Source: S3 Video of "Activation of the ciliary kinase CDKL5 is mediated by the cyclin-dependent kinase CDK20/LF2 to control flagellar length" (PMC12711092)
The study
The authors work on the green alga Chlamydomonas reinhardtii, a single cell that swims with two flagella, and on mouse cells. They ask how the flagellar protein kinase CDKL5 is regulated and what its loss (the lf5 mutant in Chlamydomonas) does to flagella, including how they move.

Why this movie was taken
It is the wild-type reference (strain g1) in a set of high-speed clips made to illustrate flagellar waveforms; the other clips show lf5 mutant cells and an lf5 cell rescued with CDKL5-GFP. One live, swimming cell is filmed in a single panel by transmitted light (DIC), with no fluorescent marker or colour; contrast was adjusted afterwards. The methods give 1,000 frames per second for waveform recordings; that every recorded frame is kept in this 116-frame file is likely but not stated. No clock or scale bar is visible in the frames supplied.

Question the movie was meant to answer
How do the two flagella of a wild-type cell move through the beat cycle, what shapes do they take, how are their beats timed relative to each other, and how does the cell body move meanwhile?

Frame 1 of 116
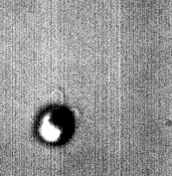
A wild-type *Chlamydomonas* cell swims by pulling itself forward with two flagella rooted at its anterior end. Each flagellum is built on a 9+2 axoneme, in which ATP-driven dynein arms slide neighbouring doublet microtubules, and structural links turn that sliding into bends. From other work, forward swimming resembles a breaststroke: both flagella sweep back, fairly straight, in the power stroke, then return folded close to the body as a bend travels from base to tip. This cycle repeats about 50-60 times a second, so at 1,000 frames per second one beat would span roughly 17-20 frames. CDKL5 is present here, making this cell the reference for the waveform, timing and body motion against which lf5 mutants can be judged.

At this instant the flagella appear bent rather than extended: one faint process rises from the body and seems to curl over at its far end, while a shorter curved trace hugs the neighbouring flank. The anterior pole therefore probably lies between them, facing up and to the right. Such curvature close to the body suits a recovery stroke, but thin flagella barely rise above the noise, and a single frame cannot give beat direction or synchrony. The strong light-dark split across the body is DIC shading, not cell polarity.

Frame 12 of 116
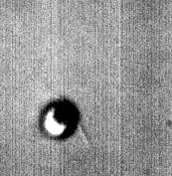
The cell finishes a recovery stroke and drives through most of a power stroke. By frame 5 the flagella have unfolded outward, one almost straight ahead of the body and the other reaching sideways with its tip still curved; this supports the earlier reading of frame 1 as recovery. The bend has moved outward toward the tip, as expected when dynein-driven sliding switches on along the axoneme from base to tip. From frame 7 the better-resolved flagellum is nearly straight and swings from its base until it trails along the flank at frame 12. Its partner opens at about the same time and tilts the opposite way, which suggests near-synchronous beating, but it becomes too faint to follow to the end.

The body barely moves while the flagella unfold, then advances by about a fifth of its diameter toward its anterior, mostly after frame 7. At this scale viscosity cancels inertia, so thrust appears as motion almost immediately. A straight flagellum held broadside to the fluid probably supplies that thrust.

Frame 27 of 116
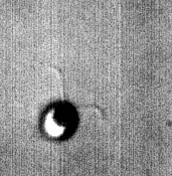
The cell completes its power stroke and carries both flagella through most of a recovery stroke. The visible flagellum trails beside the posterior half until about frame 15 and only its outer part is still faintly detectable at frames 17-18, the rest probably lying against the body. Its partner already rises at the anterior as a tight arc by frames 17-18, and by frame 20 both have emerged this way. The arcs lengthen into hooks, and by frame 27 the basal parts are nearly straight, with the curvature moved distally. Sliding is probably switching between opposing sets of doublets along the axoneme.

The arcs appear within a frame or two of each other and curve in opposite directions, strengthening the case for near-synchronous, mirror-image beating; the small lead could be real or just one arc clearing the body sooner. The body advances by about another tenth of its diameter to frame 16, then slips back by roughly a sixth as the flagella unfold, the drag cost of recovery. Folding probably keeps that cost below the power-stroke gain.

The frame 27 posture resembles that near frame 5, so one beat takes roughly 22 frames, about 45 Hz if every frame was kept at 1,000 per second.

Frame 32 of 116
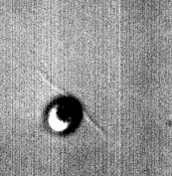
The cell enters its next power stroke and, this time, both flagella can be followed through it. The last recovery bends run out toward the tips, leaving both shafts nearly straight by about frame 30. The flagella swing back together, each turning by roughly 50 degrees over five frames in opposite directions. This is the clearest evidence so far for near-synchronous, mirror-image beating. Because the shafts stay straight while they rotate, bending must be concentrated near their bases; dyneins there are probably sliding one set of doublets while the rest of the axoneme resists the fluid load.

At frame 32 the flagella point almost oppositely, broadside to the swimming direction, where drag on them gives most thrust. The body responds by advancing about a fifth of its diameter toward the anterior, faster after frame 28, more than repaying the recovery slip. In other work, the distal striated fibre linking the two basal bodies helps coordinate the flagella; it is not visible here.

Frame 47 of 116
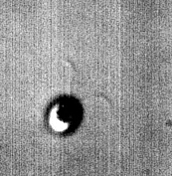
The cell finishes the power stroke and runs most of another recovery. The better-seen flagellum swings from broadside at frame 32 to slant rearward along the flank at frame 35, and only its outer part is seen at frames 37-38, when its partner is already rising beside the anterior as a tight arc. By frames 39-40 both have emerged as arcs, which by frame 47 have become wider hooks farther from the body, tips still curling outward and backward. The bend is thus travelling tipward, probably as dynein activity shifts between opposing doublet sets. Keeping the distal flagellum folded should reduce backward drag.

The body advances about a seventh of its diameter by frame 37, then slips back by the same amount while the flagella extend. That slip matches the previous one, and the gain before frame 32 leaves a net advance.

Matching postures near frames 17 and 38, 19 and 39, and 27 and 47 put the beat at about 20-21 frames, or 48-50 Hz if all frames were kept. The mirrored hooks again support near-synchrony, with one recovery arc again appearing a frame or so before the other.

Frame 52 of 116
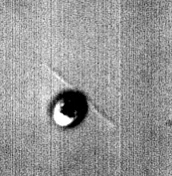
The cell starts the power stroke of its next beat, turning two partly curled flagella into nearly straight oars. The remaining recovery bends run outward: at frame 48 each shaft is straight with only its distal end folded back, and by frame 50 these end bends have almost gone. The shafts are already rotating as the tips straighten, so recovery and power stroke overlap along each axoneme: dyneins near the base have probably reversed the bend while the tip is still completing its previous cycle.

The shafts then swing back by roughly 10 degrees per frame in opposite directions, reaching an almost collinear, broadside posture at frame 52. Their matched angles probably balance the turning torques, and the body advances anteriorly by about a fifth of its diameter, mostly after frame 49, without obvious turning. That at least recovers the last slip.

The posture repeats that of frames 31-32, so this beat took 20-21 frames, and waveform and near-synchrony hold from cycle to cycle.

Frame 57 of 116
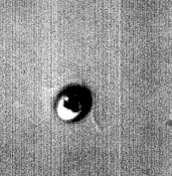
The cell completes the power stroke, turning its flagella from broadside oars into trailing shafts. Both swing back together in opposite directions, the clearer one by roughly 20 degrees and its partner by nearer 40, both more slowly per frame than in the first half of the stroke. By frame 57 one trails along the flank and its partner is almost lost beside the body, close to the frame 36 posture and consistent with a beat of about 21 frames. The unequal angles may be a real difference between the two flagella or a projection effect if the beat plane is tilted.

The body gains another fifth of its diameter toward the anterior, mostly by frame 55, then slows. With negligible inertia, that slowing means thrust is fading: the shafts now lie more nearly along the swimming axis, where drag on them is lower.

The clearer flagellum is no longer straight: its proximal part hugs the flank while its distal part flares outward. Drag probably makes the tip lag behind the actively driven base, although an early dynein switch toward recovery could also contribute. No recovery arc has yet emerged at the anterior.

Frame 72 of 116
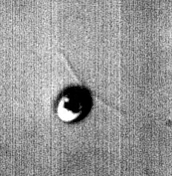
The cell runs a full recovery stroke and swings most of the way to broadside in its next power stroke. In each flagellum the new bend starts at the base while the rest still trails: a tight arc rises at the anterior on one side by frames 58-59 and on the other by frames 60-61, when that second flagellum's distal part still lies flared along the rear flank. This favours an early dynein switch near the base, though drag may still shape the tip. Both arcs then widen into mirrored hooks by frame 65, and by frame 69 straight shafts carry only a distal fold. By frame 72 they have straightened into oars about 10 degrees short of broadside, the posture of frames 31 and 51, so the beat is still about 21 frames long.

The body slips back by about a sixth of its diameter from frame 59 to 67, pauses, then regains all of it by frame 72 as the oars sweep back. Comparing matching postures, the beat nets roughly a fifth of a diameter. If the body is a typical 10 µm and all frames were kept, that is near 100 µm/s, a normal *Chlamydomonas* speed in other work.

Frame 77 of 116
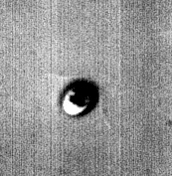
The cell drives through most of the rest of another power stroke, and this time both flagella stay visible throughout. They pass broadside together at about frame 73 and swing back in opposite directions, the clearer one by about 50 degrees and its fainter partner by roughly 35. By frame 77 both slant rearward beside the body, one crossing the anterior shoulder and the other passing the opposite flank. Because this phase was previously followed mainly in one flagellum, it extends the evidence for near-synchronous beating to late in the stroke. The same flagellum turned farther late in the previous stroke too, so the two may differ slightly, although a tilted beat plane would look similar.

The body advances anteriorly by about a fifth of its diameter, without obvious turning and slightly faster at first. Thrust probably fades as the shafts swing away from broadside. Around frame 75 the clearer flagellum's distal part points slightly more forward than its base, as expected if basal sliding leads and drag holds back the tip. The posture resembles that of frames 55-56, fitting a beat of 21-22 frames. No new recovery bend is visible yet.

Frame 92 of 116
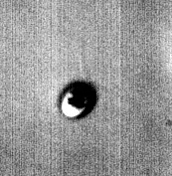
The cell runs a full recovery stroke and has just begun another power stroke. One flagellum still lies along the rear flank at frame 79. Faint arcs then appear on both sides of the anterior around frames 81-82 and grow into hooks by frame 85. By frame 89 the clearer hook has a longer shaft and its curve lies farther out, and by frame 92 the shaft is nearly straight but still angled forward. This repeats the base-to-tip bend propagation of earlier beats, probably through the same switching between dynein sets. The partner is barely above the noise, but its mirrored arc at frames 82-86 and its forward-angled shaft at frame 92 show that it is still beating in near-synchrony.

The body slips back by about a sixth of its diameter between frames 79 and 89, then regains roughly a third to a half of that by frame 92 as thrust returns.

The frame 92 posture matches frames 69-70, so this beat took about 22 frames, like the first and a frame or so longer than the two before it. The beat period therefore varies slightly.

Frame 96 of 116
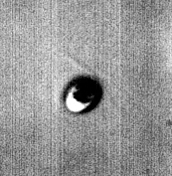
The cell drives the first half of its power stroke, sweeping the clearer flagellum from an angled-forward posture to broadside. The shaft turns by roughly 50 degrees in four frames, about 12 degrees per frame, and passes broadside around frame 95. It stays nearly straight throughout, so bending is again concentrated near the base, where dyneins are probably sliding one set of doublets while the stiff outer axoneme pushes on the fluid.

The body advances about a sixth of its diameter toward its anterior, fairly evenly and without obvious turning, which more than restores what remained of the last slip.

The broadside posture comes about 22 frames after the previous one at frame 73, within the spread of earlier beats. The partner is very faint, but by frames 95-96 it can just be seen on the opposite side, almost in line with the clearer shaft, so the two still pass broadside within about a frame of each other. *Chlamydomonas* rolls slowly as it swims in other work, so the partner may be tilting out of focus; the straight advance fits two flagella pulling equally.

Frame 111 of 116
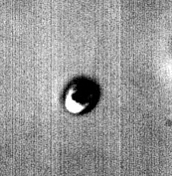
The cell finishes its power stroke and then runs a recovery stroke, now read mainly from its body motion because the flagella almost vanish. The clearer flagellum swings rearward from broadside and its faint partner does the same on the opposite side; both trail beside the body at frames 99-100, one of them is last detectable near frame 102, and from then to about frame 110 neither can be traced reliably. Faint marks near the anterior around frame 106 may be the new recovery bend, but they are too weak to give its shape or test synchrony.

The body advances by about a tenth of its diameter up to frame 101, then slips back by about a sixth, mostly between frames 103 and 109. The slip has ended by about frame 110, and at frame 111 a faint forward-angled shaft reappears as the next power stroke begins. The previous slip ran from about frame 79 to 89, so the cycle repeats after 21-22 frames, within the range of earlier beats. Regular motion with both flagella hidden favours a roll or tilt out of focus over a stalled beat.

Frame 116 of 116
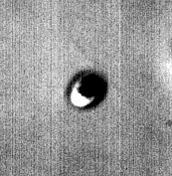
The cell drives another power stroke up to broadside. One flagellum is again a faint, nearly straight trace angled forward from the anterior at frame 112, then tilts back by roughly 50 degrees to near broadside by frame 116. Its straightness again fits dynein-driven bending concentrated near the base, though the trace is too faint to show its full shape. The partner is too faint to time, so synchrony cannot be tested here.

The body advances about a fifth of its diameter toward its anterior, fairly evenly, slightly more than repaying the last slip. This confirms that the beat continued while the flagella were hidden. A paler rim widens along one anterior flank, consistent with a slow roll or tilt, though a focus change could do the same.

Broadside postures near frames 32, 52, 73, 95 and 116 average 21 frames per beat, or about 47-48 Hz if every frame was kept. Individual beats run from about 20 to 22 frames with no drift toward slower or faster beating.

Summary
A wild-type *Chlamydomonas* cell pulls itself forward with two anterior flagella, whose bends come from ATP-driven dynein sliding of axonemal doublets (known from other work). Over 116 frames (about 0.12 s if every frame was kept at 1,000 per second) it makes about five and a half beats.

In each power stroke, nearly straight flagella swing back from their bases at roughly 10 degrees per frame, passing broadside near frames 32, 52, 73, 95 and 116. They then trail along the flanks (frames 35-37, 57, 77-79, 99-100). In recovery, tight arcs appear at the anterior and open into hooks as the bend runs tipward (frames 18-27, 38-47, 58-69, 81-89).

The body surges a little under 0.4 diameter per power stroke and slips back about 0.16 in recovery, as expected where viscosity dominates. It ends about 1.2 diameters ahead, without obvious turning. The flagella fade after frame 79 and are lost from about 103 to 110, probably through a roll or tilt, while surge and slip continue.

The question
The movie answers well for waveform and body motion, and nearly as well for timing. The flagella alternate a straight, base-driven power stroke (frames 27-37, 47-57, 69-79) with a folded recovery whose bend travels to the tip (frames 38-47, 58-69). A beat averages 21 frames, about 47-48 Hz if none was dropped, and varies between about 20 and 22 frames without drifting. Both flagella sweep together in mirror image, best seen at frames 20-32, 39-52 and 62-77, and pass broadside within about one frame of each other, or 5% of a beat. The partner is very faint after frame 79 but still mirrors the clearer flagellum to about frame 100; timing cannot be judged after that. The body surges for slightly more than half of each beat and slips for the rest. Without the mutant clips, this cell alone says nothing about CDKL5's role.

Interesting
1. Recovery costs the cell roughly 40-50% of each power-stroke gain, in every beat. This could measure how well folding limits backward drag, and whether longer flagella change that cost. I am confident of the ratio in this cell, not of how general it is. Body tracking in many wild-type, *lf5* and rescued cells, with drag models using traced waveforms, would test it.

2. The two flagella may not be quite equal. One raises its recovery arc a frame or two before the other in the first three recoveries, and the same one swings farther back late in the stroke in at least two beats. In other work the flagellum nearer the eyespot lags its partner slightly while staying locked to it (PMC3973360). A tilted beat plane, or one arc hidden longer by the body, could look the same; confidence is low. Held cells with the eyespot visible would separate these.

3. The flagellum's distal part flares outward while its base hugs the flank, and a new arc rises at its base before the rear piece has gone (frames 57-61). Drag lag, an early basal dynein switch, or both could explain this; confidence is moderate. Curvature tracing at raised viscosity, or in dynein-arm mutants, could distinguish them.

